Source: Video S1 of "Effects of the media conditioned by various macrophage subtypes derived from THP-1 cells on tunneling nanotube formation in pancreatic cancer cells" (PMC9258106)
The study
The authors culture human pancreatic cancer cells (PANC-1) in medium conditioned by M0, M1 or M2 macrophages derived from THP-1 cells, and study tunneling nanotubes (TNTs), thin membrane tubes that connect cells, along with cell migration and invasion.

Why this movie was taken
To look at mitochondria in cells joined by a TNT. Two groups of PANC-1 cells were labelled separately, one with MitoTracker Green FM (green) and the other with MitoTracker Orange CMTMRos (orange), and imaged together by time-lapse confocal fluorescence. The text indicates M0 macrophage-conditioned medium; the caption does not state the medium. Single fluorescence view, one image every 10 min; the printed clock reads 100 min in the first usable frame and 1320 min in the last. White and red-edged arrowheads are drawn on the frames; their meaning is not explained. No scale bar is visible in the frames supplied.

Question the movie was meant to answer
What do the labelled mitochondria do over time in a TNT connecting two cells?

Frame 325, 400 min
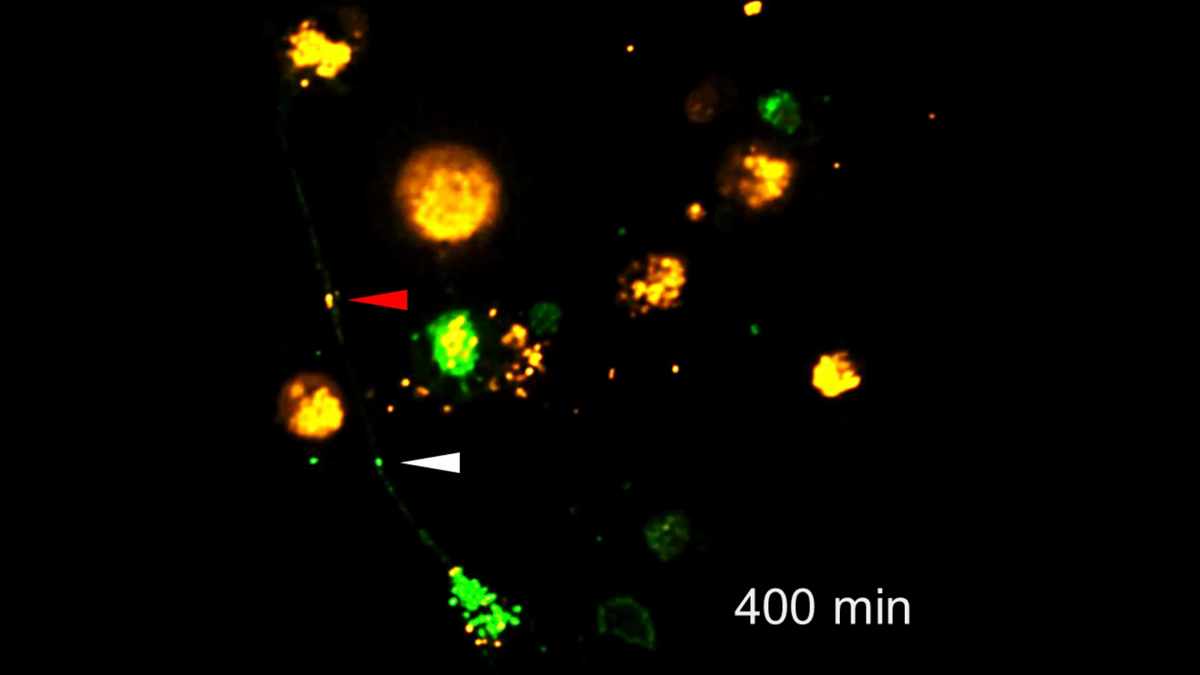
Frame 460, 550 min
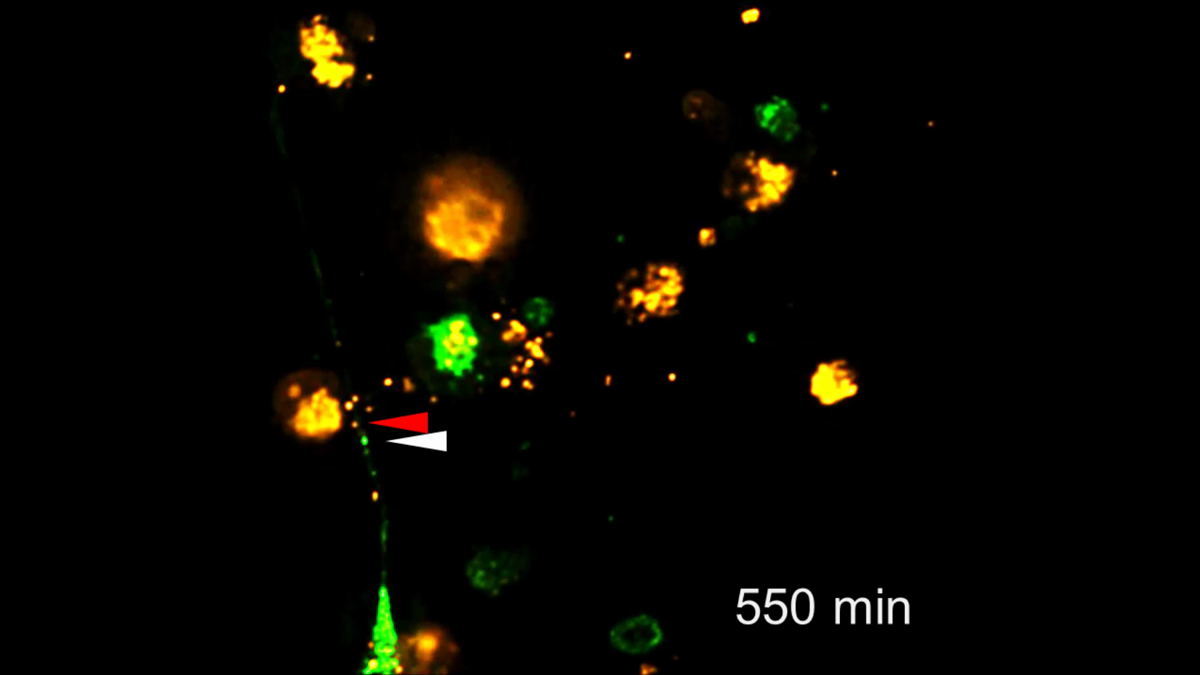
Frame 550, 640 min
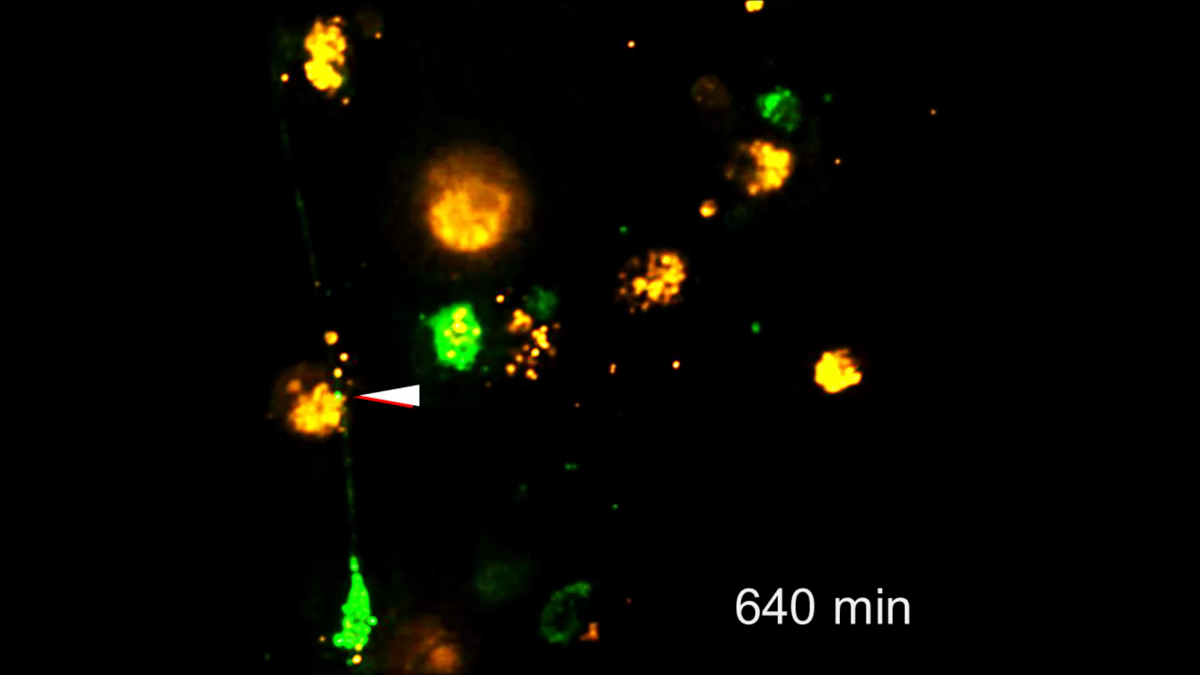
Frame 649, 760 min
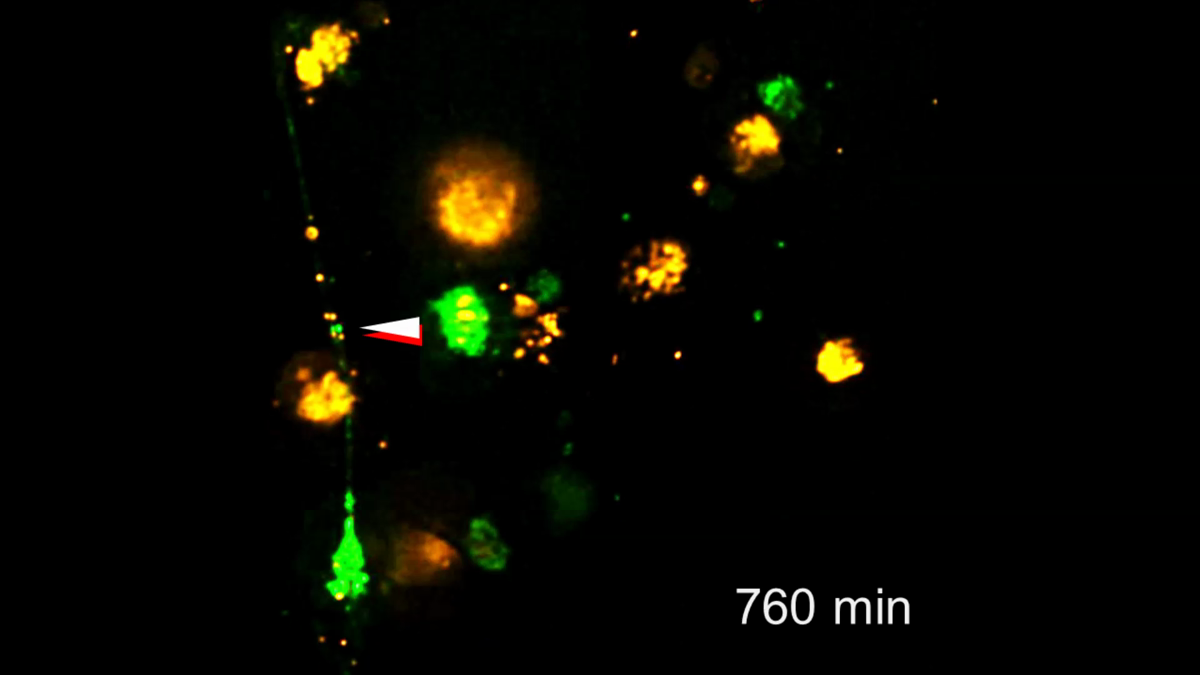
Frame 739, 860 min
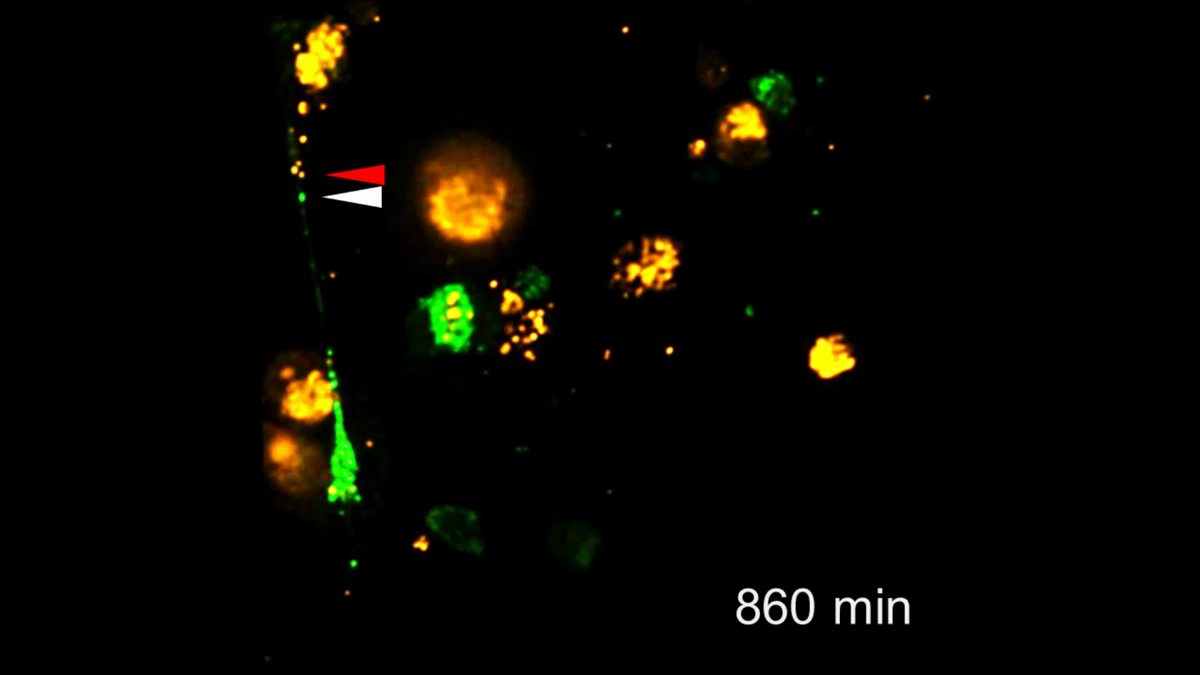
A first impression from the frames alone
The bridge appears to gather loose Orange fragments and carry them toward the far end. Seen: Orange fragments lying in a row beside the neighbouring Green cell shift sideways after about 560 min and line up with the bridge. They then move toward the upper Orange cell, one of them as the leader. Inference: the outside of the tube may capture shed mitochondria or vesicles and move them by surface flow, giving an apparent transfer route that needs no open tube. This would be a distinct activity of the bridge and also a serious confounder for mitochondrial transfer scoring. Tube contact in depth is unproven.

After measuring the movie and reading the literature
Loose stained fragments join a cell bridge
In one movie of one bridge between two cancer cells, two of three stained particles lying beside the bridge moved over to it and rode toward one cell, but whether they travelled outside, inside or merely near it could not be tested.

Surface capture, the first reader's inference, cannot be tested here: there is no membrane label, depth series, bead or inhibitor, and the paper has no second movie. The one contact test I could run, for a visible tether, did not clear its control.

The observation itself holds, for 2 of 3 particles at one bridge. Using stationary debris as reference and a fitted bridge line, the first particle came from 17 um to within about 1 um between 520 and 640 min, mostly in 570-610 min. The second came from 10.5 um to within about 1 um by 700 min, after a brief downward step at 610. The third stayed 19-23 um away until 630; a dot that is probably the same particle later settled about 10 um away and never joined. The bridge hardly moved by comparison. Drift and medium flow are therefore poor explanations.

Once aligned, the first particle led a column toward the upper cell at 0.22-0.23 um/min, against 0.11-0.15 for the marked green mitochondrion and 0.05-0.08 for the lower cell's edge. That requires a force beyond simple haulage. But the support is uneven: in 700-760 min the second particle and the Orange mitochondrion-like particle slowed to 0.12 and 0.07, close to the cell edge. From 790 to 850 min all objects and the lower cell moved at 0.44-0.54, so arrival near the upper cell was largely shortening of the whole process.

The bright-field image of the same field shows a process about 7 um wide above and 2-3 um below. A particle could lie on, in or under it and look the same. The particles might be outside vesicles or debris, material taken up by the process, or organelles in a neighbouring cell's margin, since that cell had contracted at 360-380 min. I put joining at 0.65 and outer-face carriage at 0.3.

The paper reports only the head-on pair; Fig. 4 includes the fragments without comment; Figs 1 and 2 show other material; the supplement legends do not address it, and its images could not be viewed. Vesicles moving along the outside of cancer-cell bridges, with capture suggested, were published in 2024 (PMC11762852), and viruses ride filopodia outside by actin flow.

This is a real side event, plausibly a new example of a known kind, useful mainly as a caution: side-recruited particles here end up matching bridge cargo in colour and path.

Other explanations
1) Organelles inside the margin or a branch of a neighbouring cell that touched or merged with the process (about 0.25). For: the fragments lie at the edge of a Green cell that contracts between 360 and 380 min; single file with U and W. Against: no branch established.
2) Uptake by the process, then ordinary internal transport (about 0.2). Not separable here.
3) Passive haulage by retraction and the advancing lower cell. Adequate alone for 790-850 min (0.44-0.54 um/min for all). Not adequate for B at 650-760 min (2.7-5 times the edge rate) or for the approach; about adequate for A and U at 700-760 min. As sole cause about 0.1.
4) Passing above or below without contact, on an unlabelled cell or protrusion (about 0.15). Untested: one bright-field frame only, no depth data.
5) Medium flow, stage drift or encoding artefact: disfavoured by the stationary dots and D.

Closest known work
Nearest: PMC11762852 (opened; prostate cancer, Biomolecules 2024). It states that extracellular vesicles were seen interacting with and moving along the external side of TNTs/cellular bridges and suggests capture. Same: the proposed idea, in cancer-cell bridges. Left as new: pancreatic cells, MitoTracker-bright particles, approach from 10.5-17 um over tens of minutes, and single-file mixing with bridge mitochondria, n = 2 particles and with the outer-face route untested.
PMC2518865 (opened): HPV-16 carried on the outside of filopodia and retraction fibres by actin retrograde flow. Same kind of capture; differs in cargo size and in protrusions that are not bridges.
PMC11257967 (opened): review of protrusions and vesicles; the passages returned do not report this.
PMC10917768 (opened): MitoTracker signal transfers without mitochondria, another route to the same confounder. PMC13030966: abstract only.

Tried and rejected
Nearest-neighbour tracks jumped at the 580 min A/B crossing and under arrowheads and were replaced by listed positions; A/B identity across 580 min is my reading. Phase-correlation drift was replaced by the stationary dot. The tether failed its halo control. My suspicion that the authors' red arrowhead switched to a side fragment was not supported for frames 643-741, where the Orange spot next to W passes from below to above it; after about frame 821 its identity in the crowd is uncertain.

